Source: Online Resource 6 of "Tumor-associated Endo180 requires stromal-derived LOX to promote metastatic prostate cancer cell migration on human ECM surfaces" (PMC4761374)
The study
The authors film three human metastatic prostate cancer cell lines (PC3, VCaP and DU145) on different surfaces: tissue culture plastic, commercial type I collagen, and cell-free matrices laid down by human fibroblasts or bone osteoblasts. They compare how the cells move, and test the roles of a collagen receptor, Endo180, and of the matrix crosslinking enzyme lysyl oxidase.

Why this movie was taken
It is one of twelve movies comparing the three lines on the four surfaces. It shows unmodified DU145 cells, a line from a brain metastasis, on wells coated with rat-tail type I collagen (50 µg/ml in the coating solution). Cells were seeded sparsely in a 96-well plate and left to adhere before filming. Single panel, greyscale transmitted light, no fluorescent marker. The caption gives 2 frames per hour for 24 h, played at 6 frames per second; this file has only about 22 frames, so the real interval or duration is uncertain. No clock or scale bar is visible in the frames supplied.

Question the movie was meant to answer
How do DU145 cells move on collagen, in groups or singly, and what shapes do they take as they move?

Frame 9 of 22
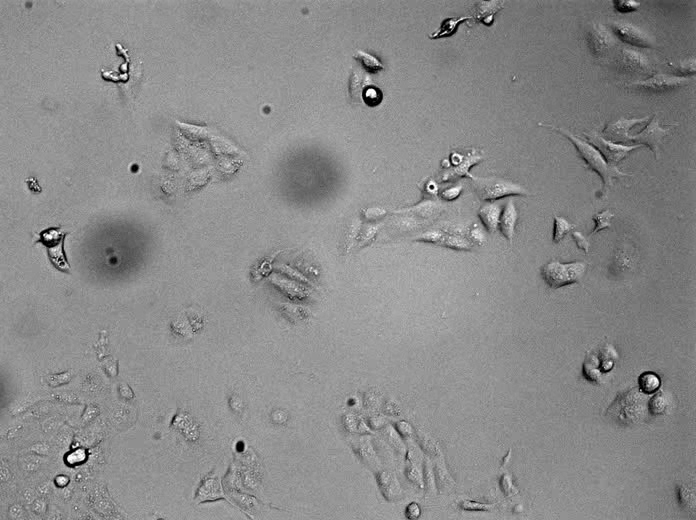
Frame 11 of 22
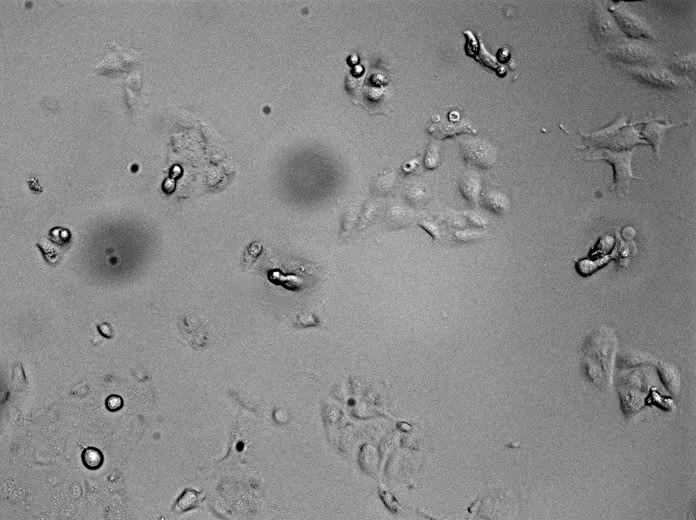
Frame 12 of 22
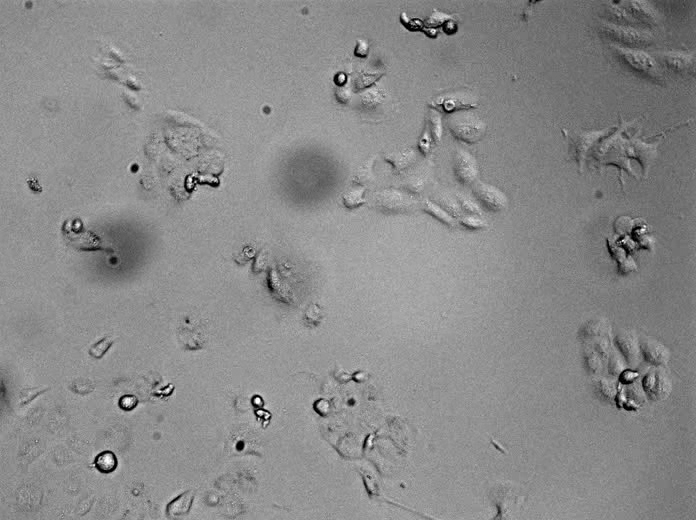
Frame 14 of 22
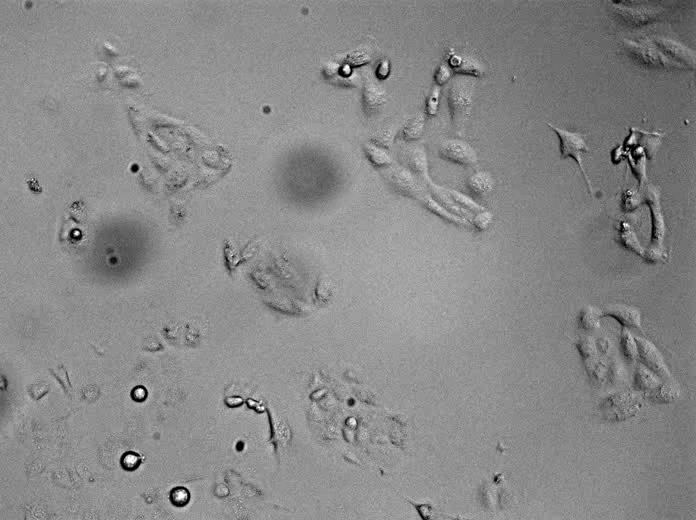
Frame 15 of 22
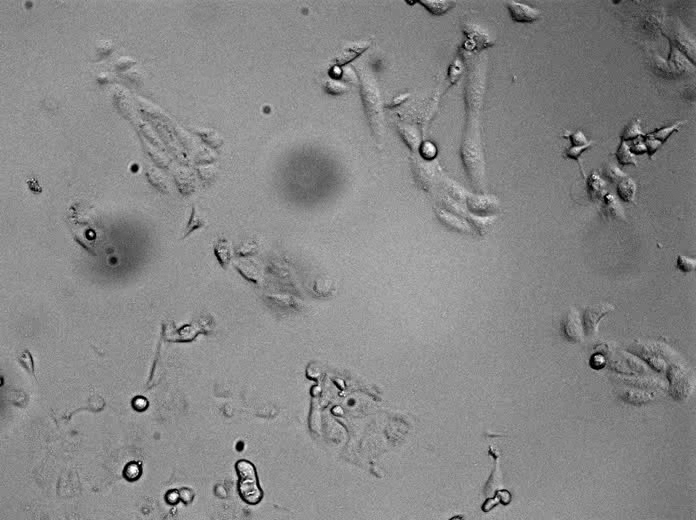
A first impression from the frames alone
A compact epithelial island turns inside out into a ring and then two long parallel files, with no visible track. Seen: the cohesive sheet opens round a cell-free patch (frames 9-11). The patch grows until only two cell files remain, joined at cap and rear (frames 15-18), and one file becomes a chain of ovals with narrow necks. Established: epithelial islands on uniform flat collagen usually spread as sheets, while single-file chains are more typical of confined or fibrous settings. Inference: traction at opposite ends may open a central hole and thin its rim, so a chain can form by tearing a sheet from within rather than by cells lining up. Hidden collagen bundles or local loss of coating could do the same.

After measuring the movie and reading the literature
One cancer-cell island opens and unravels
In one movie, one small island of prostate cancer cells on a collagen-coated plate developed a clear gap and was drawn out into a chain of cells on one side and a single long tethered body on the other, for reasons the movie cannot show.

First, what failed. The full sequence is one island in one movie: 0 of 5 other movies opened repeats it, and only one of those five has comparable islands. A test of whether rounded, perhaps dividing, cells start gaps found no excess: 2 of 22 events against 5.6% of random island points here, and 4 of 57 against 7.1% on plastic. The test is weak, as it did not score the frame-8 event itself, so a trigger is neither shown nor excluded. Force and junctions cannot be tested in this movie.

What remains is partly as first described. The field is steady. At frame 8 two round cells sit at the island's right end, and at frame 9 spread cells arch round a grey patch there. That patch is not bare: its texture matches the island's flat lamellae. By frame 11 one part is as smooth as clean substrate, though several sites at frames 13-16 are not. The clear area is 922 px at frame 11, nearly closes and splits by frame 14, then grows from 640 px at frame 15 to 4124 px at frame 20. From frame 16 a neighbouring group helps close the top. The early ring and later gap may therefore not be a single hole.

During growth the upper cap travels away while the lower end hardly moves, and a left bridge thins and parts. The left side is a true chain of ovals. The right side begins as separate cells, becomes one smooth strand, and by frame 18 looks like one spindle body on two tethers. Two files in parallel is thus true only briefly.

No track is visible beneath the future strands, and the clear patch moves with the group. A thin collagen bundle would still be invisible. DU145 on plastic shows a tethered spindle cell at an island's edge, but the clear area measured there lies between groups and is not a firm match.

The likeliest account is ordinary unravelling as the ends move apart. Arms of cells enclosing an edge bay is a serious rival. Both are inferred.

The source paper scores only broad modes of movement and shows a still before the opening. Spontaneous holes with aligned rim cells, and cracks from free edges, are known in MDCK sheets. This adds one small-island example. Filming at short intervals with nuclear, membrane and collagen labels would decide.

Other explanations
1. Two arms of cells enclose an edge bay, later joined by neighbours, instead of a sheet rupturing (about 30%). For: patch at the former right edge with newly spread cells arching round it; the gap nearly closes at frame 14; a neighbour group caps it from frame 16. Against: frame-9 texture is film-like rather than bare. 2. Hidden collagen bundle or coating defect (about 8%). For: a thin coat is invisible in this contrast. Against: no track; the clear patch moves upward with the group (centre y 183 at frame 11, about 120 at 15-20). Plastic no longer counts strongly against it, since that gap is not a clear match. 3. Patch covered by very flat cells (about 10%). For: true at frame 9, some later sites high, one thin site reads like substrate. Against: frames 11, 12, 16 and 18 have clean readings. 4. Drift or splice (<2%): excluded. Right strand only: fusion or re-merging sisters versus overlap is undecided.

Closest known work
Nearest opened: PMC13469578, a model of spontaneous holes in epithelial monolayers that reviews MDCK work: holes on soft not stiff substrates, cells aligning along the border as the hole grows, division not required. Same: gap growth with aligned rim cells. Differs: confluent sheets and theory; here one small free island on coated plastic. PMC11525174 (opened): stretched suspended MDCK sheets crack at cell junctions, mostly from free edges where cells are very elongated. Same: elongated edge cells and parting. Differs: imposed stretch, no substrate. PMC7614076 (Sonam et al.) could not be opened. PMC7132200 (abstract only): E-cadherin falls in mitotic rounding. PMC3935944 (title and abstract opening only): DU145 colony types. Left as new: only one example of an island ending as a chain plus a tethered body; no new mechanism.

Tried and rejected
Withdrawn from my first draft: (a) that DU145 on plastic opens a similar gap: on re-check the measured area lies between cell groups (a check was over-bright and of little use); (b) that cell division triggered the opening: no excess over chance, with a weak test. Rejected: drift or splicing; bare patch at frame 9; steady growth from frame 9; two multicellular files throughout. The hole detector gives many spurious enclosures in faint movies, so no rate is claimed. A first run of the trigger test printed nothing. Fusion of right-hand cells is undecided.

